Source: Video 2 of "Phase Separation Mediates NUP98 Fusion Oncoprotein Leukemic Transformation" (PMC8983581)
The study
NUP98–HOXA9 (NHA9) joins the disordered, FG motif-rich N-terminal part of NUP98 to the DNA-binding homeodomain of HOXA9. NUP98 fusions have long been known to form nuclear puncta. The authors express tagged normal and mutant versions in cultured human HEK293T cells and in mouse blood progenitors, and ask how the puncta form and what they do.

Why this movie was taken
It is part of the test of whether DNA binding affects the behaviour of the protein. A live HEK293T cell expresses G-NHA9–ΔDNA, which is NHA9 tagged with monomeric EGFP and carrying three amino acid changes in the homeodomain meant to weaken DNA binding. Green shows this protein; no DNA stain or cell outline is shown. Single panel, time-lapse confocal microscopy, 172 ms per frame, about 10 s in total; printed clock in mm:ss (00:00 to 00:09). There is a white scale bar, but its length is not given in the text available. Whether each green body lies in the nucleus or cytoplasm is not marked.

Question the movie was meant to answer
How do the green bodies behave over a few seconds, in position, shape, size and number?

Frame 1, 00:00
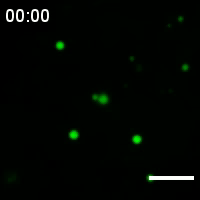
NUP98-HOXA9 joins two kinds of protein chemistry. Its disordered NUP98 part carries many FG motifs, which in other FG-rich proteins stick to one another weakly and can draw the protein into dense condensates. Its HOXA9 homeodomain normally grips DNA, which could pin such assemblies to chromatin and keep them small and apart; in fixed-time measurements of the same constructs, the version that cannot bind DNA forms fewer, larger nuclear puncta (PMC9580871). The three homeodomain changes in G-NHA9–ΔDNA are meant to loosen that grip while leaving the FG part able to self-associate, so the movie tests what the bodies do when they are less tethered: whether they wander, meet, and then fuse like liquid or stay stuck like solid grains.

At the start the protein has already condensed into a few well-separated, round bodies, with almost none visible between them, though display contrast may hide a dilute pool. The bright ones are about one and a half times as wide as the faintest spots, so blur alone does not set their outline and their roundness fits surface tension acting on a liquid. Some fainter bodies are narrow and so probably small; others are dim but broad, so probably out of the focal plane. Near the centre, a small body abuts a larger one, and each keeps its own outline. They may be about to fuse, merely touching, or overlapping in depth; one frame cannot say. Nor can it show whether these bodies lie in the nucleus.

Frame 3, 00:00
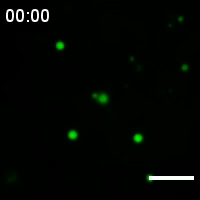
The G-NHA9–ΔDNA bodies are already jostling independently within about a third of a second. The two bright lower bodies shift in different directions, one sideways and the other obliquely by roughly a sixth of its own width, while the bright upper body hardly moves. Stage drift would carry them all together, so each body is moving on its own within the cell. Thermal buffeting and active stirring of the surroundings could both produce such steps, and weakened DNA binding probably makes them easier, but this movie alone cannot show that without the DNA-binding version.

In the central pair, the small body swings slightly around its larger neighbour and dims a little, perhaps tilting out of focus. Their centres come no closer and the notch between them remains, so fusion has not begun. They could be loosely stuck together or just passing at different depths. The number, size and roundness of the bright bodies stay the same.

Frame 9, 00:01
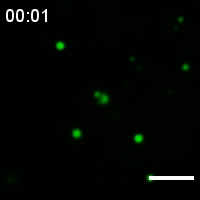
The G-NHA9–ΔDNA bodies move in uneven, individual steps over this second. The lower-left body only jitters at first, then hops toward the central pair by about two-fifths of its width within one frame, dimming slightly as it does, while its similar-sized neighbours barely shift. A faint small body near the upper-right group jumps by about its own width. Small bodies meet less drag, but size cannot explain why equal-sized ones differ, so their surroundings probably do: crowding, brief attachments that let go, or local active stirring. Weakened DNA binding fits this freedom but is not proven by it.

In the central pair, the small body pivots around the larger one by about 15 degrees, mostly in the last step. Their centres draw up to a tenth closer along the way but are back at their starting distance by the end, so the approach did not hold. The small body's brightness recovers, so the earlier dimming was probably a focus change rather than lost protein. The larger body looks lopsided at the end, perhaps deforming or moving during the scan, but two separate peaks and a clear notch remain, so fusion has not begun. The bright bodies have not changed in number, and the isolated ones stay round.

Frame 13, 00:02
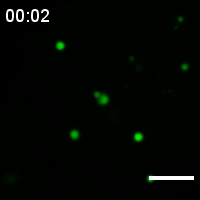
The G-NHA9–ΔDNA bodies keep moving independently, but each has its own degree of freedom. The lower-left body drifts back away from the centre over several small steps, about a quarter of its width in all, and so undoes roughly two-thirds of the hop it has just made. Such a return is what random wandering, or a body recoiling within soft surroundings, would give; directed transport would have carried on. The lower-right body shifts about a seventh of its width toward the central pair, then stalls. The similar-sized upper-left body stays put, so it is probably caged by crowded surroundings or held by some remaining attachment. The lower-left body dims while the lower-right one brightens slightly; bleaching should dim both, so they are probably also moving in depth.

In the central pair, the larger body becomes rounder again, so its earlier lopsidedness was not the start of fusion, and the spacing stays at its starting value. After about two seconds side by side, the two remain distinct. If they truly touch, a viscous or gel-like interior or a resistant surface could delay merging; separation in depth remains equally possible.

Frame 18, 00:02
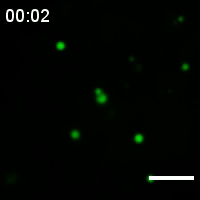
The central pair of G-NHA9–ΔDNA bodies is now behaving as a loosely linked doublet. The small body pivots about 25 degrees around its larger partner, mostly in the first third of a second, while their spacing varies only within measurement jitter. The larger body also shifts by about a fifth of its width, yet they stay together. That makes chance overlap in depth less likely than before, and weak FG contacts at their surfaces could hold them while letting one roll around the other. A shared pocket confining both could do the same. The notch persists, so slow fusion, a gel-like interior or a thin barrier between them all remain possible.

The lower-left body stops creeping, and the lower-right one moves back away from the pair by about a seventh of its width, so its earlier approach was wandering rather than attraction. The faint body in the upper-right group makes another single-frame hop of about its own width. The bright bodies stay round and equal in number.

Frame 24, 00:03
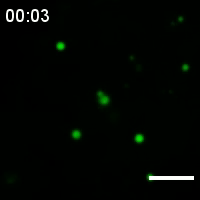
The central pair of G-NHA9–ΔDNA bodies is now travelling as a unit. Both partners shift the same way by about a quarter of the larger one's width, mostly in the last half second. This strengthens the case for a linked doublet, but a very faint, blurred body just beyond the larger partner seems to move the same way. Local flow or a shifting patch of surroundings could therefore be carrying all three, without any bond between the pair.

Before this, the small body swings about ten degrees and sits more than a tenth closer to its partner, then moves only partly back out. The two end slightly nearer than they had been over the first three seconds, and the notch between them is shallower. This could be the contact starting to tighten, or the pair tilting in depth, which would shorten the apparent spacing and would also explain why the small body dims at the end. Two peaks remain, so nearly four seconds of contact, if it is contact, have not produced fusion.

Elsewhere the lower-left body drifts about a seventh of its width toward the lower-right one and brightens, consistent with returning to focus. The upper-left body remains held, and the bright bodies keep their number and roundness.

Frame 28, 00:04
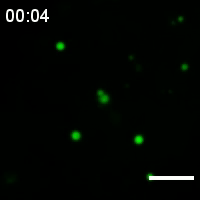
The central pair of G-NHA9–ΔDNA bodies keeps travelling as a doublet. It moves away from the two lower bodies by about a seventh of the larger partner's width, mostly in the last third of a second. The faint, blurred body beyond the larger partner now shifts away from the pair, so a patch of flow carrying all three is less likely than I suggested. A real link between the partners, or a shared pocket, fits better. Their spacing hardly changes within this interval but holds at about a tenth below its value in the first three seconds, so the closer seating has lasted. The small body's brief dimming reverses as a focus change would, and a shallow notch remains. More than four and a half seconds of apparent contact have still not given fusion.

The lower bodies step away from the pair by similar amounts but at different times: the lower-left one early, brightening as it returns to focus, the lower-right one later in a single frame. That staggering points to separate local pushes or releases rather than a common drift. The upper-left body stays confined, and the bright bodies keep their number and roundness.

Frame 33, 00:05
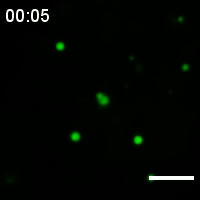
The central pair of G-NHA9–ΔDNA bodies reverses course while staying linked, and its partners draw closer. The pair moves back toward the two lower bodies by about a fifth of the larger partner's width, undoing the last drift, so that drift was wandering rather than directed transport. The small body leads and pivots about 10 degrees, and the larger one follows mostly in a single step.

Their centres end about a tenth closer over this interval and a fifth closer than in the first three seconds, well beyond the frame-to-frame jitter. The light between them also rises and the notch is shallower, as a widening neck of shared material would give. The small body brightens to nearly match its partner, however, probably by moving into the same focal plane, and a tilt in depth could shorten the apparent spacing and fill the notch too. A neck is therefore possible but not shown; two peaks remain.

The faint companion in the upper-right group fades from view, more likely by leaving the focal plane than by dissolving or merging, since its brighter neighbour gains no light. The lower bodies shift only slightly, the upper-left one stays confined, and all the isolated bright bodies remain round.

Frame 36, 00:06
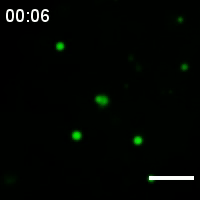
The central doublet of G-NHA9–ΔDNA bodies turns and tightens together. The small body swings about 30 degrees around its partner in half a second, a little faster in each successive step and about as fast as its earlier quick swings. The larger body barely shifts, as expected if it carries most of the drag. My earlier picture of one body rolling around the other was too specific: two stuck spheres rotating as a rigid pair would look the same.

Their centres end roughly a sixth closer, about a third nearer than in the first three seconds, and the outline becomes more bean-like. This could be slow coalescence, but the small body is now slightly the brighter of the two while the larger one dims, so the pair is probably also tilting in depth, which would shorten the apparent spacing. Two lobes can still be made out, so fusion is not established.

The lower-left body moves about a fifth of its width, partly toward the pair, probably more wandering. The lower-right body hardly moves and the upper-left one stays confined. All the isolated bright bodies remain round.

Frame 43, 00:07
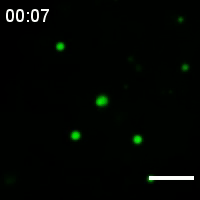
The central doublet of G-NHA9–ΔDNA bodies now looks most like a merging pair. Its two lobes give way step by step to one compact, slightly elongated body, its length falling by roughly a tenth and its notch almost gone. It also keeps turning, so the smaller lobe now faces the lower-left body. If this is fusion, FG contacts are rearranging across the joined surfaces while surface tension rounds the shared volume. A process lasting seconds, rather than one abrupt snap, would suggest a viscous fluid.

The pair also brightens, however, and turning one partner above the other would shorten its outline, hide the notch and stack their light just as well. A faint internal unevenness remains, so fusion is probable but not complete or proven; staying compact as it tumbles would support it.

The lower bodies shift only about a tenth of their width, in different directions, and the upper-left one stays confined. These isolated bodies stay round, without the pair's shape change.

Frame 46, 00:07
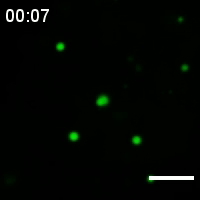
The central pair of G-NHA9–ΔDNA bodies stays compact as one egg-shaped unit, but it does not round up further. Its narrow end still points toward the lower-left body, and a slight shoulder remains where the notch was. It dims a little and ends marginally longer, so the earlier brightening and shortening were probably partly a tilt in depth. Staying joined for another half second, with no clear gap reappearing, still favours a broad neck of shared material. If so, the FG-rich interior is viscous enough that surface tension has not yet made a sphere. Two firmly stuck bodies, partly overlapping in depth, remain possible.

The lower-left body drifts about a fifth of its width away from the pair, undoing its recent approach, which supports wandering over attraction. The lower-right body shifts about a tenth and dims slightly at the end, probably by leaving focus. The upper-left body stays confined, and the isolated bright bodies remain round.

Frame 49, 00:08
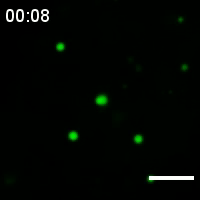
The central G-NHA9–ΔDNA pair now behaves more like one relaxing drop. Its shoulder smooths away and the egg shape becomes a shorter, blunter oval, mostly by the second of three steps, while its long axis turns by very roughly 20 degrees. Staying compact through this turn is what fusion predicts, so coalescence is now the better reading. Surface tension would be pulling the joined volume toward a sphere as FG contacts break and re-form inside. The oval still has not become round about a second after the notch nearly closed, which fits a viscous interior. A firmly stuck pair turning further in depth could still look like this, and fluorescence alone cannot show that the contents have mixed.

The lower-right body wanders about a fifth of its width in uneven steps, sideways relative to the pair rather than toward or away from it, while the lower-left one shifts about a tenth. The upper-left body remains confined, and the isolated bright bodies stay round.

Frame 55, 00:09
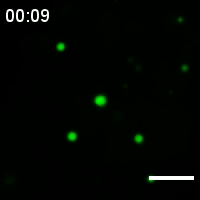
The central G-NHA9–ΔDNA pair has now rounded into what looks like a single drop. It is still oval for the first third of a second, then becomes nearly round around mid-interval and stays that way to the end, with one central brightness peak and no notch. This is what surface tension should do to a joined, FG-rich liquid, and rounding over roughly three seconds from the bean shape suggests a viscous one. The drop is only about a tenth wider than the larger partner was before merging. That is roughly what adding the small partner's volume would give, because volume grows with the cube of width, although blur and focus make the comparison rough. Coalescence is therefore the best reading, reducing the bright bodies by one. The pair also keeps brightening, probably in part by coming into better focus, and partners stacked in depth would look round and bright too, so an end-on view is not fully excluded.

The merged body shifts about a tenth of its width and the lower-left one slightly more, while the lower-right and upper-left bodies barely move. None of these isolated bodies changes shape.

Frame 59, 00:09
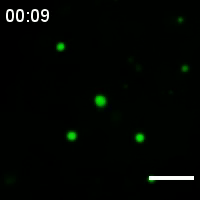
The merged G-NHA9–ΔDNA body remains a single compact drop, but it is not yet a settled sphere. It becomes slightly oval for about a third of a second, with its long axis slanting toward the lower-right body, then rounds up partly by the end. It also dims a little, so the rounder, brighter view just before was probably partly end-on or in better focus. The ovality is small, and movement during the scan could add to it, but no notch or second peak returns as the body turns. That still favours coalescence into a viscous drop over two stacked partners, without proving that the contents mixed.

The lower-right body steps about a seventh of its width sideways, keeping its distance from the drop, and brightens, probably by coming into focus. The lower-left body shifts less, and the upper-left one stays confined. These bodies have stayed round and have not met another bright body, so the movie cannot say whether they would fuse on contact. Whether weakened DNA binding enabled the merger needs the DNA-binding version for comparison.

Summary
NUP98-HOXA9 combines a disordered FG-rich part, whose weak self-contacts probably draw the protein into condensates, with a homeodomain that normally binds DNA. With binding weakened, G-NHA9–ΔDNA still forms a few dense, round bodies at 00:00, so strong DNA binding is not needed for them to exist. The two lower bodies wander to about a third of their width from where they began, with repeated reversals; the lower-left one covers about 60% of its width between its extremes. The upper-left body shows only a slight shift, mostly shared with the far-right bodies and probably drift of the cell or stage.

In the centre, a smaller body sits against a larger one from 00:00. The doublet pivots at constant spacing for about three seconds, sits about a tenth closer by 00:04, then closes steadily from just before 00:05. It becomes bean-shaped by 00:06, one egg shape by 00:07 and nearly round by 00:09. This looks like coalescence: surface tension rounds the joined volume while FG contacts rearrange. The final drop is only about a tenth wider than the larger partner, roughly as pooling their unequal volumes predicts.

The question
The bodies wander locally, mostly stay round and keep their apparent size, and one touching pair appears to merge and round up within seconds, reducing the bright bodies by one. A few faint bodies also fade, probably by leaving focus. Motion is clear from comparing the lower bodies at 00:00, 00:02, 00:07 and 00:09. The merger is supported by the doublet at 00:02, shallow notch at 00:05, egg shape at 00:07 and nearly round drop at 00:09, and the authors' legend calls it a fusion event. In a single focal plane, stacked partners are not fully excluded, nor is mixing shown. One event cannot give a fusion rate.

This movie alone cannot show that weakened DNA binding caused the mobility or fusion. The companion movie of the DNA-binding version shows a nucleus filled with well over a hundred small puncta in one plane, whose pattern stays recognisable over 13 seconds. Measurements on the same constructs agree that losing DNA binding gives fewer, larger puncta (PMC9580871). In sea-squirt embryos, Hes repressor condensates likewise fuse into large droplets once they cannot bind DNA (PMC7946874). A tether to chromatin that limits meeting and fusion would fit all of these, but expression level was not matched between the two movies.

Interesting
First, the pair stays side by side for almost five seconds before closing steadily, then takes roughly four to round up. A surface barrier, a thin gap that must drain, or chromatin caught between them could delay fusion. I am moderately sure of the delay, less sure of true contact. In the slower companion movie of the same mutant, two bodies sit side by side for about 100 seconds, then become one within 20, which supports a waiting step. Fast volumetric imaging of many pairs, and two differently labelled pools, would test contact and mixing.

Second, similar-sized bodies differ in mobility. The lower ones keep spreading with time, a dimmer body at the far right rattles within about half its width, and the upper-left one barely moves. Local crowding or residual chromatin attachment could cage the last two. The difference is clear, the cause unknown. Tracking with DNA and nuclear-envelope markers, against a homeodomain deletion, would separate these.

Third, the pair starts dimmer than the brightest isolated bodies and matches them as it merges, its light in this plane rising by nearly half. Moving into focus is most likely, since the lower-left body alone halves and regains its light without merging; denser packing or pooled thickness could contribute. Integrated fluorescence through the full depth should stay constant if two bodies simply combine.

